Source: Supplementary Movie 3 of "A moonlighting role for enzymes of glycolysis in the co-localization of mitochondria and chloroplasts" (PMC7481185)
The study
The authors map which proteins the cytosolic glycolytic enzymes of Arabidopsis thaliana bind, and use mutants of two of these enzymes, phosphoglycerate mutase and enolase, to ask what the enzymes do in the cell besides catalysis. Part of this is live confocal imaging of organelles in leaves.

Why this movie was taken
It is the enolase mutant film in a set of three; the others show wild type and the phosphoglycerate mutase double mutant pgam1/2. The plants express a GFP targeted to mitochondria (shown cyan); magenta is autofluorescence from chloroplasts. Single panel. Time-lapse with a 63x water objective, one frame every 0.86 s for about 1 min; the printed clock runs from 0 to 58 sec. There is a white scale bar, but its length is not given. Which enolase allele was filmed (enolase-2 or enolase-4), and whether by day or night, is not stated for the movie.

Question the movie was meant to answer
How do mitochondria behave over one minute in leaf cells lacking normal enolase, and how are they placed relative to the chloroplasts?

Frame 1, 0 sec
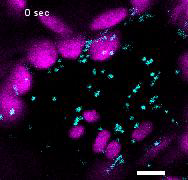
These leaf cells keep their organelles in a thin layer of cytoplasm pressed against the wall by a large vacuole. Mitochondria, marked by the targeted GFP, normally travel there on actin, driven mainly by class XI myosins, and pause beside chloroplasts, seen by their chlorophyll autofluorescence. In plants generally, such closeness should ease exchange of photorespiratory metabolites, organic acids and CO2. Cytosolic enolase makes phosphoenolpyruvate, a step toward the pyruvate that mitochondria oxidise, and part of the glycolytic enzyme pool sits on the mitochondrial surface. The mutant tests whether enolase also influences where mitochondria sit and how they move, although any defect could instead follow from altered metabolism or energy supply.

At the start, the mitochondria are mostly separate dots and short rods, with a few clumps, so the population is discrete rather than one fused network. Many lie in the chloroplast-free region, well away from any chloroplast. Others crowd between the large chloroplasts, lie over them, or sit beside the smaller ones, so association is not abolished. The large chloroplasts are probably mesophyll, and the small ones perhaps epidermal, so more than one cell may be in view. Overlap in one optical section does not prove contact, and motility cannot yet be judged.

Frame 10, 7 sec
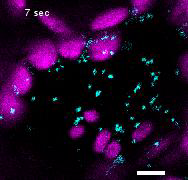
The mitochondria are essentially parked: over seven seconds I can follow nearly every one, and a typical one shifts by less than a tenth of its own width. None makes a sustained run. In Arabidopsis mesophyll cells, directed, actin-dependent movement runs at roughly 0.35 to 1 micrometre per second (PMC7935954), so several body lengths would be expected in this time. The isolated mitochondria in the chloroplast-free region hold station as firmly as those beside chloroplasts, so chloroplast attachment alone cannot explain the stillness.

The remaining motion is a small jitter, with slight rearrangement in the group wedged between two large chloroplasts. It probably resembles the slow wiggling that continues in other cells after actin is disrupted (PMC7935954). The flickering brightness of faint mitochondria is within noise and slight focus change, and I see no convincing fusion or fission.

In the study's wild-type film some mitochondria already travel several body lengths within this time, and in the pgam1/2 film long mitochondria slide past one another, so such imaging does not by itself stop movement. Tethering, weak myosin or actin drive, or low ATP could each hold the mitochondria here. Cell type or the condition of this sample could also contribute, because each genotype is represented by a single field.

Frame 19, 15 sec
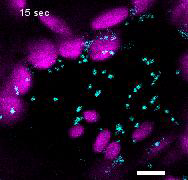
The mitochondria stay parked, now for 15 seconds: the same dots and rods hold the same neighbours, both in the chloroplast-free region and against the chloroplasts, and none makes a directed run. The chloroplasts also hold their positions, so there is no sign of bulk cytoplasmic streaming carrying organelles along. Brief pauses between myosin-driven runs are normal in plant cells, but in an actively moving population some members should have set off by now. The longer, shared stillness therefore makes a chance pause less likely. Anchoring to actin, ER or other membranes, or simply crowding in thin cytoplasm, probably limits even passive wandering.

One rod in the chloroplast-free region now looks like two adjoining dots. I would not call this fission, because the halves have not moved apart and the signal is noisy; they may have been two touching mitochondria all along. The mitochondrial signal along the edge of one large chloroplast only brightens and fades, without any net travel.

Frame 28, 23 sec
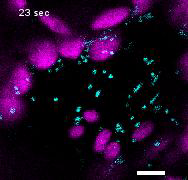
The mitochondria remain parked through 23 seconds, both in the chloroplast-free region and beside chloroplasts, and none starts a directed run. The clearer rods also keep their tilt, so turning appears restricted as well as travel. A rod held at a single point could still pivot, so these probably lie along actin or ER strands or are hemmed in by thin cytoplasm, though the movie labels neither.

The two adjoining dots I noted at 15 seconds now read as one continuous rod again, which further weakens fission. Equally, this is not evidence of fusion: the gap comes and goes between neighbouring frames, as noise in a small, dim organelle would make it do. A neighbouring rod that now looks longer and thinner had already looked so briefly a few seconds earlier.

The GFP marks where mitochondria are, not how well they respire, so stillness alone cannot separate low ATP from tethering or weak motor drive.

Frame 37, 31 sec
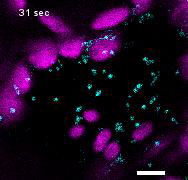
The mitochondria remain parked at 31 seconds: a typical one sits only about an eighth of its own width from where it started, whether isolated or beside a chloroplast, and the few that have crept farthest have covered less than half a width. Freely diffusing organelles should spread steadily with time, but this spread grows more slowly than that, which favours confinement by tethers or crowded, thin cytoplasm over simple loss of motor drive. The argument is modest, because the shifts are close to the noise and very slow diffusion could look similar. Weak drive could still contribute, since myosin pulling would normally overcome loose confinement.

There is also no visible exchange between the two groups. No isolated mitochondrion reaches a chloroplast, and none beside a chloroplast clearly leaves. The present arrangement must therefore have been set before filming, and half a minute cannot show whether the mutant is poor at making or keeping such associations.

The gap in the rod that I discussed earlier keeps coming and going, so I still see no fission or fusion.

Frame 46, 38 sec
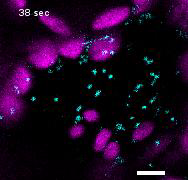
Most mitochondria stay parked through 38 seconds, but one that overlaps the rim of a large chloroplast begins to creep inward over it, covering nearly its own width in seven seconds. It stays with the same chloroplast, so this is a shift within an association rather than an arrival or departure. Rolling or pivoting of a short rod could look much the same, and its slowness suggests wiggling rather than a myosin-driven run. I see no directed run elsewhere and no lasting split or merger.

Two small mitochondria in the chloroplast-free region have become fainter. They belong to a gradual dimming of many mitochondria around the edge of the field, while a central group keeps its brightness, so the section has probably tilted or shifted slightly in depth rather than individual mitochondria losing GFP.

Parking need not cut the isolated mitochondria off from metabolites, because small molecules generally diffuse across a few micrometres of cytosol in well under a second. What distance from chloroplasts more plausibly costs is local channelling, such as recapture of photorespiratory CO2, but this movie measures no metabolic exchange.

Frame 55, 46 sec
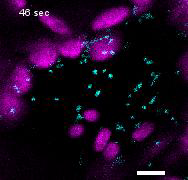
The mitochondria remain mostly parked through 46 seconds, with two slow exceptions. The one overlapping the large chloroplast's rim creeps a little farther inward. Between two of the small chloroplasts, a mitochondrial group that had been spread across the gap has drawn up against the upper one, shifting about its own width since 31 seconds while its lower part fades. That could be a small approach to a chloroplast, a pivot, or partial loss from the section. Neither resembles transport.

The isolated mitochondria still make no lasting contact with one another. In other Arabidopsis work, mitochondria meet and fuse to form transient networks that could allow exchange of genetic material (PMC9467649). A population held apart like this probably has fewer chances to mix, although less than a minute is too short to measure that. The row along the edge of one large chloroplast looks joined, then beaded, then joined again, so I see no fusion there.

The GFP patch beside the lowest small chloroplast was already there and keeps its place, dimly. A separate faint patch farther from the chloroplasts is noise-like, gone by the next frame. One thin section shows stillness for the mitochondria in focus but could miss motion in depth.

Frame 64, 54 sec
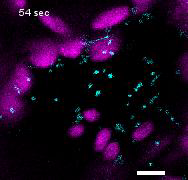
The mitochondria stay parked through 54 seconds, those in the chloroplast-free region and most of those beside chloroplasts alike, so neither directed transport nor exchange between the groups has appeared in almost a minute. One isolated mitochondrion has begun to edge toward a neighbour, by less than half its width in these eight seconds, without touching it. Three rods on one side of the chloroplast-free region lean roughly the same way, and a nearby string of dots runs across that direction. They may lie along cortical actin or ER strands; if so, they have probably kept their attachment but are not being pulled along.

The faint signal against one of the lower small chloroplasts persists, so it is probably a mitochondrion lying at the edge of the section.

The pgam1/2 film does not match this stillness: there, thread-like mitochondria slide and rearrange throughout. Phosphoglycerate mutase catalyses the step just before enolase, and the double mutant has no detectable activity of that enzyme (PMC9553893). A simple shortage of phosphoenolpyruvate, or loss of a scaffold the two enzymes share, would therefore be expected to slow mitochondria in both mutants. That makes an enolase-specific effect, or a peculiarity of this cell, more likely. Restoring the mutant with catalytically dead enolase would help separate enzyme activity from protein presence.

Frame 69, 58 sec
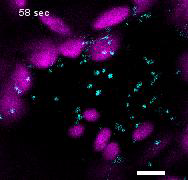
The mitochondria end the minute almost where they began it: a typical one is about a fifth of its own width from its starting place, and in these last four seconds none starts a run or changes group. The exceptions are slow. The mitochondrion that overlaps one large chloroplast's rim has crept roughly two widths inward since the half-minute, and the isolated one that edged toward its neighbour is still short of contact. One isolated mitochondrion looks cleft, whole, then cleft again within about a second each time, too reversible to be division. The thread of GFP along one large chloroplast also breaks and rejoins in place, so it is probably one or more mitochondria squeezed into the thin cytoplasm there.

Over this minute, then, the mutant shows mitochondria in mixed positions, some at chloroplasts and many not, with almost no transport. In the wild-type film many mitochondria gather against chloroplasts, yet they keep moving around them and others travel between them. Mitochondria are highly mobile in pgam1/2. The stillness is therefore unlike both other films and is the stronger observation. Distance from chloroplasts alone does not show failed tethering: if the chloroplast-free region belongs to an epidermal pavement cell, which has few, small chloroplasts, many mitochondria would be isolated anyway. The wild-type field appears to be mainly mesophyll, so one film per genotype does not yet tie either feature to enolase.

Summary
In leaf cells, mitochondria oxidise products of glycolysis and exchange metabolites with chloroplasts. From other work, myosin XI carries them along actin, while mitochondria associated with chloroplasts mostly wiggle in place (PMC7935954). In this enolase mutant, the GFP-marked mitochondria began as dots, short rods and a few clumps, some at chloroplasts and many apart (0 s). By 7 s they were clearly parked, and at 15, 31 and 46 s they kept the same neighbours. A typical mitochondrion ended only about a fifth of its width from where it started. A few crept: one overlapping a large chloroplast's rim moved about two widths inward after 31 s, a group between two small chloroplasts drew up against one of them by 46 s, and one isolated mitochondrion edged toward a neighbour after that. Chloroplasts also nearly held position. Apparent splits and mergers reversed too quickly to be convincing fission or fusion. An elongated GFP signal below the small chloroplasts dimmed gradually over the minute to a faint patch, probably leaving focus, as did others near the edge of the field. At 58 s the arrangement was nearly unchanged. Tethering, crowding, weak motor drive or low ATP could each explain this.

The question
The movie answers the descriptive question fairly clearly, but the role of enolase only partly. Over one minute, in-focus mitochondria made no sustained runs, as 0, 15, 31, 46 and 58 s show together. Their placement was mixed: some stayed beside or over chloroplasts, while many stayed in the chloroplast-free region, and I saw no clear exchange between these groups. Association was therefore not abolished, but overlap in one section does not prove contact. The control films make the stillness stand out. Wild-type mitochondria crowd around chloroplasts yet rearrange and travel, and in pgam1/2 thread-like mitochondria slide continually. In later work the same group describes phosphoglycerate mutase, enolase and pyruvate kinase as a complex that helps tether mitochondria to chloroplasts (PMC9553893); losing a tether would not obviously stop movement. There is one field per genotype, at different magnifications and probably in different cell types, so neither placement nor mobility can be compared strictly. The unknown allele, time of day and scale-bar length limit comparison and speed measurements.

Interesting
First, two mitochondria overlapping one large chloroplast keep their spacing from 0 to 58 s, while another at its rim creeps inward from 31 s. The pair could reflect stable docking, or merely general stillness. Persistence is clear; docking is uncertain. Three-dimensional imaging, contact-site reporters or optical tweezers could test it.

Second, the two mutants differ although their enzymes catalyse neighbouring steps: mitochondria are parked here and highly mobile in pgam1/2. Simple loss of phosphoenolpyruvate supply or of a shared scaffold would predict similar behaviour, so an enolase-specific effect or an unhealthy cell is worth considering. Chloroplast stillness does not help decide, since chloroplasts hardly move in the other films either. I am confident of the difference between these films, but not that genotype causes it. More cells per genotype, with actin, other organelles and an ATP sensor imaged, would help.

Third, GFP forms a thread along a large chloroplast's edge (clearest at 46 s), unlike the isolated dots. It could be one elongated mitochondrion or several squeezed into a row. I have low confidence in either. Super-resolution imaging, with photoactivatable matrix GFP to test continuity, would distinguish them.

